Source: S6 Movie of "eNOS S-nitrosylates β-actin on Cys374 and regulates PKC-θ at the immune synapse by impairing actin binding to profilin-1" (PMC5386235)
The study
The authors use human T cells to ask whether nitric oxide made by the enzyme eNOS affects actin and signalling molecules at the immune synapse, the contact between a T cell and an antigen-presenting cell.

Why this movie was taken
It is the untreated, wild-type reference for companion movies of cells with mutated actin or given a nitric oxide donor. CH7C17 Jurkat T cells stably express wild-type β-actin tagged with mCherry (red; shows where the tagged actin is). They are mixed with Raji B cells carrying the superantigen SEB, which act as antigen-presenting cells; these carry no red marker and are seen only in bright field. Live confocal imaging at 37°C, 63x objective, one frame every 30 s. Three panels: merge (left), bright field (middle, labelled Beta-Actin WT), red fluorescence (right). The printed clock runs from -150 s to 420 s; zero is probably the start of cell contact, but the caption does not say. No scale bar is given in the caption.

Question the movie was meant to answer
Where is β-actin in the T cell, and does its distribution change around contact with an antigen-presenting cell?

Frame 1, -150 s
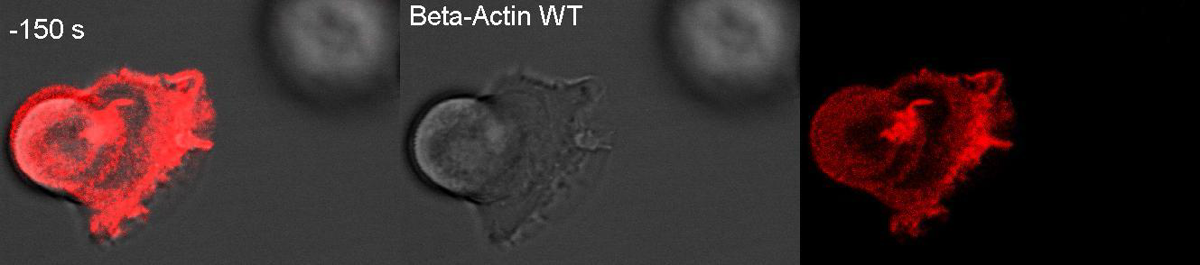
The system is a T cell looking for an antigen-presenting cell. The Jurkat T cell carries β-actin-mCherry, which reports both filaments and unpolymerised actin, so a bright area means more tagged actin, not necessarily more polymerisation. The Raji B cell is unlabelled and displays the superantigen SEB, which bridges MHC class II to the T cell receptor. In other work, receptor engagement drives Arp2/3-dependent actin assembly at the contact, spreading the T cell over its partner; actin then often clears from the centre into a peripheral ring. This untreated cell shows how wild-type actin behaves, as a baseline for mutated actin or added nitric oxide.

At -150 s the T cell is already polarised but has not joined the visible candidate partner, a rounded, mCherry-negative and out-of-focus cell, probably the Raji cell, lying across a clear gap. The T cell has spread a thin, fan-shaped lamella from its rounded body. Actin is concentrated along the fan's ruffled margin and short projections, as expected for a protrusive edge, and is sparser in the lamella behind it. A second actin-rich patch lies where body meets lamella, perhaps a dorsal ruffle or an internal pool. The fan faces broadly toward the other cell's side, but one frame cannot show whether it is steering there. Actin polarity therefore precedes this contact, so any later enrichment must be judged against it.

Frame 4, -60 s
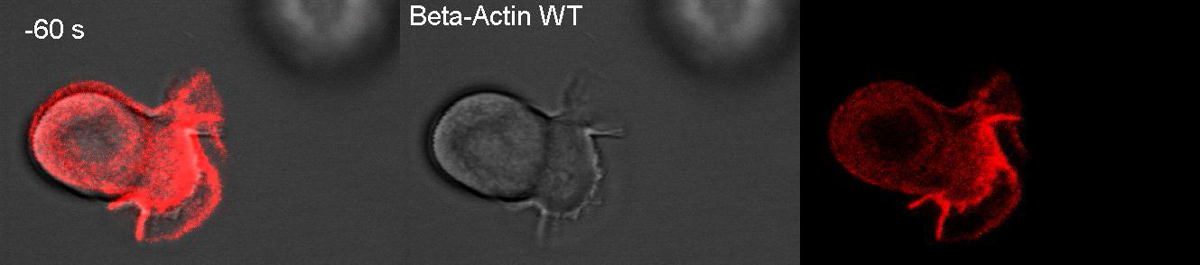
The T cell is remodelling its front and drawing its body up behind it, still without touching the probable Raji cell, so this actin activity precedes any visible contact between them. The broad fan has collapsed into a narrower, shorter lobe joined to the body at a neck. The rear has moved forward while the foremost edge has gained little ground, which fits rear retraction, probably by myosin II, outpacing net protrusion.

The front is still being rebuilt: the lower flank of the fan withdrew, spikes came and went within 30 s, and by -90 s a thin, actin-rimmed veil extended beyond the thicker ridge. Such turnover is expected of Arp2/3-driven sheets with bundled spikes, though neither is labelled. Actin stays concentrated in this front, and the sparse zone behind it has shrunk as the lamella shortened.

The actin patch near the body persisted at -120 s but was gone by -90 s. A transient dorsal ruffle would explain this, but a focus shift could too.

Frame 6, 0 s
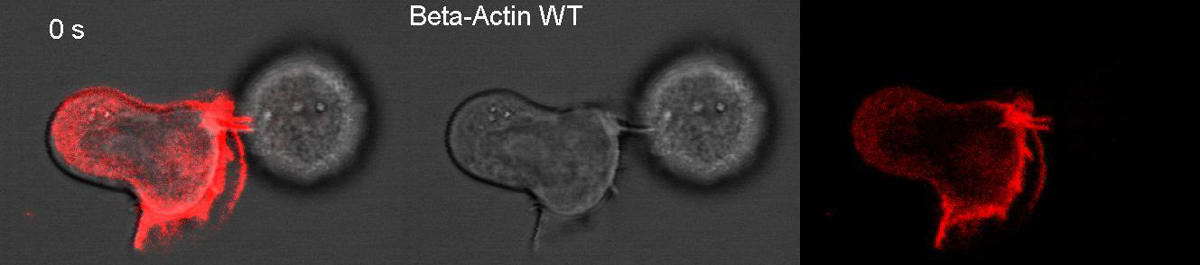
The T cell makes its first visible contact with the probable Raji cell, by finger-like protrusions rather than a broad interface. That fits clock zero as contact here, although in the companion wild-type movie the two cells touch minutes before its zero. At -30 s actin-rich spikes already projected from one corner of the front while the Raji-like cell lay off the opposite corner. By 0 s two parallel spikes reach the rounded cell's edge, though overlap in depth cannot be excluded. These spikes therefore probably represent ongoing exploration, and their actin is not yet evidence of a receptor response.

The partner's identity is uncertain: at -30 s it lies about 1.7 cell diameters from where the out-of-focus cell was at -60 s, so it may be a different cell. It then moves about 0.9 diameter by 0 s, too fast for crawling, so it was probably carried in. The fan's earlier direction is thus no evidence of steering.

Meanwhile, the T cell's contents have moved forward: the front lobe has filled out, the neck has widened, and the mCherry-poor zone, probably the nucleus, now stretches through it. Actin has thinned inside the lobe but stays concentrated along its margin and at the spike bases.

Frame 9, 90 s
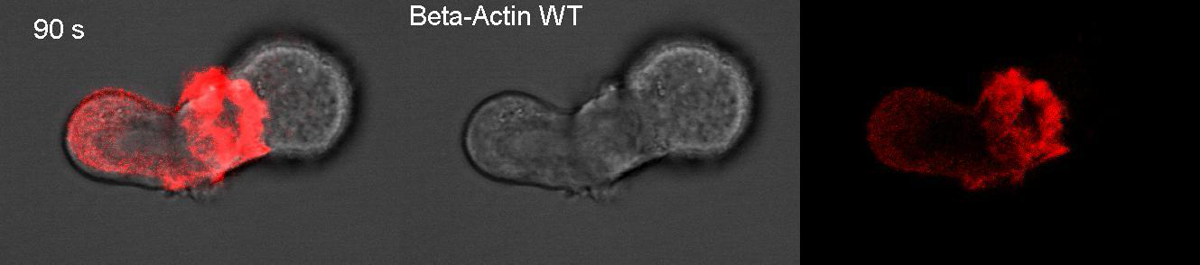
The T cell now commits its actin to the contact, the first change that exceeds its pre-contact polarity. By 30 s its front abuts the probable Raji cell; the partner has itself moved toward the T cell by about a quarter of its diameter, perhaps pulled in by the adhering spikes or simply drifting, so the gap did not close by T cell spreading alone. Actin still lines the whole leading margin and fills spikes on the flank facing away. By 60 s a dense, ruffled actin mass has built up at the contact, while the off-target flank has thinned. By 90 s that flank is largely withdrawn, and the T cell has straightened toward its partner, with a pointed actin-rich edge hugging the partner's side.

This delay of roughly a minute fits receptor signalling to Arp2/3 through WAVE2 and WASP, known from other T cell synapses (PMC12185546), although signalling is not imaged here. Redistribution of existing actin probably contributes too.

At 90 s actin surrounds a sparse pocket within the mass. This could be early central clearing, seen obliquely, but a gap between folded ruffles would look similar, so it needs to persist.

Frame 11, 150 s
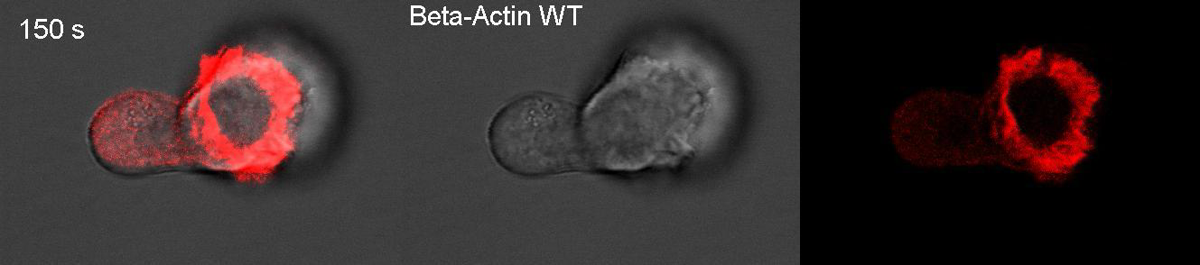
The T cell has spread over its partner and reorganised its contact actin into a complete peripheral ring around an actin-poor centre. Between 90 and 120 s its outer edge advances by about a quarter of the partner's diameter across the Raji cell, which drops out of focus, then it slows. The sparse pocket grew about fivefold in area by 120 s, so it was early clearing rather than a gap between ruffles. At 120 s the ring was already closed, but a broad, folded actin sheet still covered its side nearest the T cell body; by 150 s that sheet had narrowed to a band and the clearing had widened rearward and rounded.

The ragged rim suggests continued Arp2/3-driven spreading. In cytotoxic T cells, actin likewise leaves the synapse centre about a minute after contact while assembly relocates to the perimeter (PMC4448150). We probably see the synapse nearly face-on, though a section through an actin cup would also look ring-like.

Between 120 and 150 s the T cell body draws in toward the ring by about a tenth. The body's mCherry falls by about a quarter from 90 to 150 s while the plane's total does not fall, which fits recruitment of existing actin; a focus change could contribute.

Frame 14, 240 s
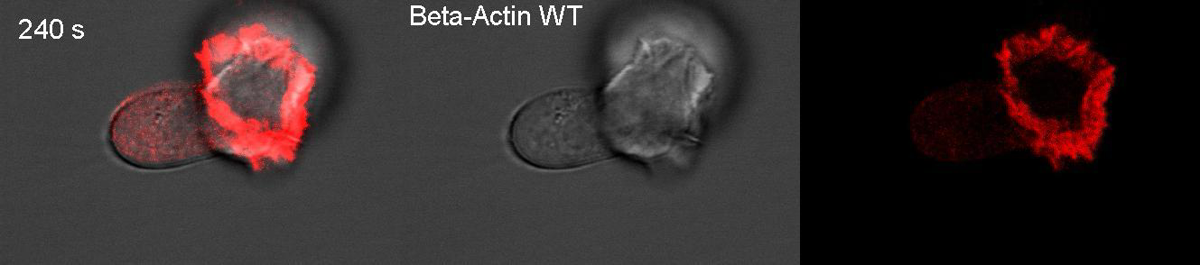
The T cell now holds its synapse in a dynamic steady state, with a stable actin ring built from a constantly changing edge. The clearing stays open throughout, with well under half the body's mCherry signal, and changes shape more than area, so central depletion is sustained for at least 90 s. Meanwhile the rim is remade within 30 s: lobes and notches along the side farthest from the body at 210 s are replaced by a smoother band at 240 s, while new lobes extend elsewhere. Bright field shows pleated membrane where β-actin is concentrated, so some of the ring's apparent thickness is folded ruffle. The ring thins to a strand beside the body by 180–210 s, then starts to thicken by 240 s.

Such persistence with turnover fits edge assembly balanced by inward flow and disassembly, though single frames cannot show flow.

The T cell body does not draw in further: the distance from its rear to the ring's centre stays nearly constant, and a shallow waist remains. Instead the ring and the Raji cell swing together, by about a fifth of the partner's diameter or more, about a body that changes little in length. This suggests that ring and partner are mechanically coupled, though passive tilting of the pair would look the same.

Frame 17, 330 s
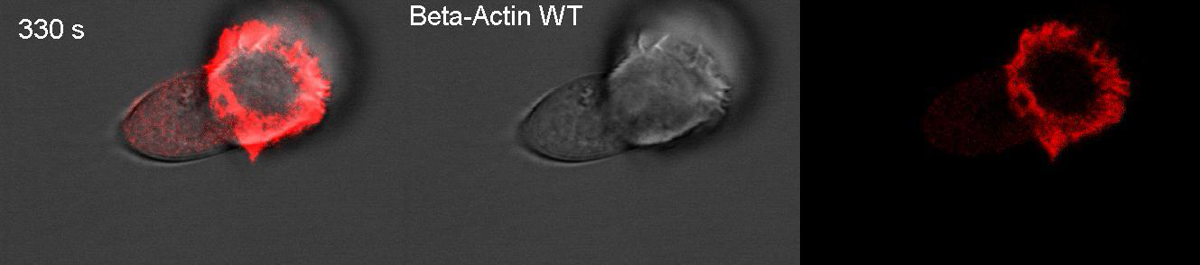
The T cell keeps its synapse open and its actin peripheral, so the steady state now spans at least 180 s, although the ring's inner border is as mobile as its rim. Actin widens inward and the clearing loses about a sixth of its area through 270–300 s, most clearly on the side away from the Raji cell's exposed edge; by 330 s the clearing has reopened and rounded. On the side where the Raji cell protrudes, actin thins to a near-gap at 300 s, then partly refills with short radial spikes. This fits local bursts of assembly, probably by Arp2/3, balanced by disassembly, though shifting focus through ruffles could contribute.

The body's rear and the ring's far edge advance about equally, so the cell keeps its length, while its waist fills out and its rear begins to taper. Inside the body, a cluster of small granules comes about 40% closer to the ring. Roughly half of this is the ring's body-side actin widening toward them; the rest is a small forward shift. They may be vesicles drawn along microtubules as the centrosome polarises, as in other synapses, but neither is labelled.

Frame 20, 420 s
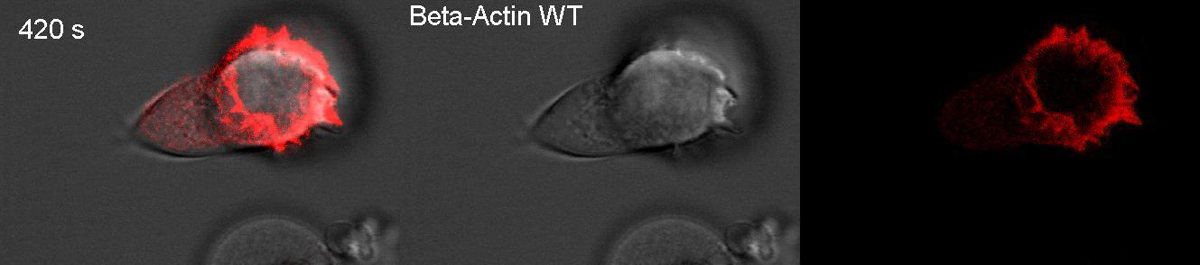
The T cell keeps its synapse to the end of the movie: the actin-poor centre has now stayed open for about 270 s, although the ring's body side loosens again. By 360 s the gap over the Raji cell has refilled and the pointed lobe has withdrawn, so both were local fluctuations. At 390 s the body-side band opens into patchy mesh, and by 420 s its thickness has nearly halved to a thin inner strand, while the far rim keeps more of its actin and pushes out a pointed corner. A similar strand at 180–210 s later recovered, so this may be another fluctuation rather than a lasting shift; tilt or focus could also dim it. Total mCherry in the plane is about a third lower than when the ring closed, so bleaching or focus loss must be considered.

The T cell, its ring and the Raji cell move slightly in the same direction, and the ring gains no clear ground over its partner, so the pair travels or drifts together. The body tapers to a point with a faint tail, perhaps a last attachment being pulled.

The granules reach the ring's edge by 360–390 s, then become hard to follow, so their delivery remains unproven. Another mCherry-negative cell appears nearby without contact, and the T cell shows no obvious redirection of actin toward it. Overall, wild-type actin moves from a searching front to a sustained, continually remodelled synaptic ring.

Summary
A T cell recognises an antigen-presenting cell by rebuilding its actin cortex around the contact; receptor signals, known from other work, drive Arp2/3-dependent assembly there. This Jurkat cell was already polarised at -150 s, with β-actin-mCherry concentrated along a fan-shaped, ruffled front. The fan shortened by -60 s, and actin-rich spikes reached the probable Raji cell at 0 s. By 30 s the partner had moved closer; actin still lined the whole front, then massed at the contact by 60 s while the flank facing away thinned and withdrew by 90 s. The front then spread over the partner, and a sparse pocket opened into an actin-poor centre, enclosed by a ring at 120–150 s. The ring persisted to 420 s, but its lobes, gaps and inner border changed between frames, which fits continuous assembly and disassembly. The body drew in by about a tenth between 120 and 150 s, then kept nearly the same length to 330 s, shortening only slightly by the end. Ring and partner moved together, and by 420 s the rear had tapered and the body-side actin had thinned again, as it had at 180–210 s.

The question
Before contact, β-actin lies mainly in the T cell's protrusive front, with weaker signal through the body (-150 to 0 s). After contact it redistributes: it accumulates at the interface (60–90 s), then forms a peripheral ring around a depleted centre (120–150 s), which lasts to 420 s. The movie answers clearly for where tagged actin goes in this cell, best shown by comparing 0, 150 and 240 s. Before its drug is added, the wild-type cell of the companion nitric oxide donor movie forms a similar ring, so the pattern is not unique to this cell. The movie answers only partly for cause, because it has no antigen-free control, actin was polarised beforehand, and the tag does not separate filaments from monomers. A single plane, with the partner out of focus, leaves the ring's depth uncertain, and slow loss of mCherry limits comparison of early and late brightness.

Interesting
First, as actin built up at the contact, the flank facing away withdrew and the body signal fell by about a quarter from 90 to 150 s, while the plane's total did not fall. The two fronts may compete for limited actin or Arp2/3. I am sure of the flank's withdrawal and fairly sure of redistribution in that interval, but not of competition; later dimming could be bleaching or focus. Volumetric imaging of total mCherry, with photoactivated actin tracked from the flank, would test it.

Second, spikes touched the partner about a minute before actin massed there, and the partner moved toward the T cell in between. The spikes may be sensors, as T cell microvilli are in other work (PMC10036606), or tethers that pull the partner in. The order is clear at 30 s resolution; either role is a guess, since drift could move the partner and, in the companion movie, cells touched for minutes before a ring formed. Calcium imaging with faster frames, and formin inhibition to remove spikes, would test it.

Third, the ring repeatedly lost and regained actin locally without breaking: a strand beside the body at 180–210 s, a near-gap at 300 s, and a strand again at 420 s. In other T cells, WASP-dependent actin and myosin II tension keep a fluctuating synapse symmetric (PMC7049817). I am fairly confident that the first two changes recovered; whether the last would is unknown, and tilt could mimic it. Longer three-dimensional imaging of many cells, with WASP and myosin II inhibition, would help.

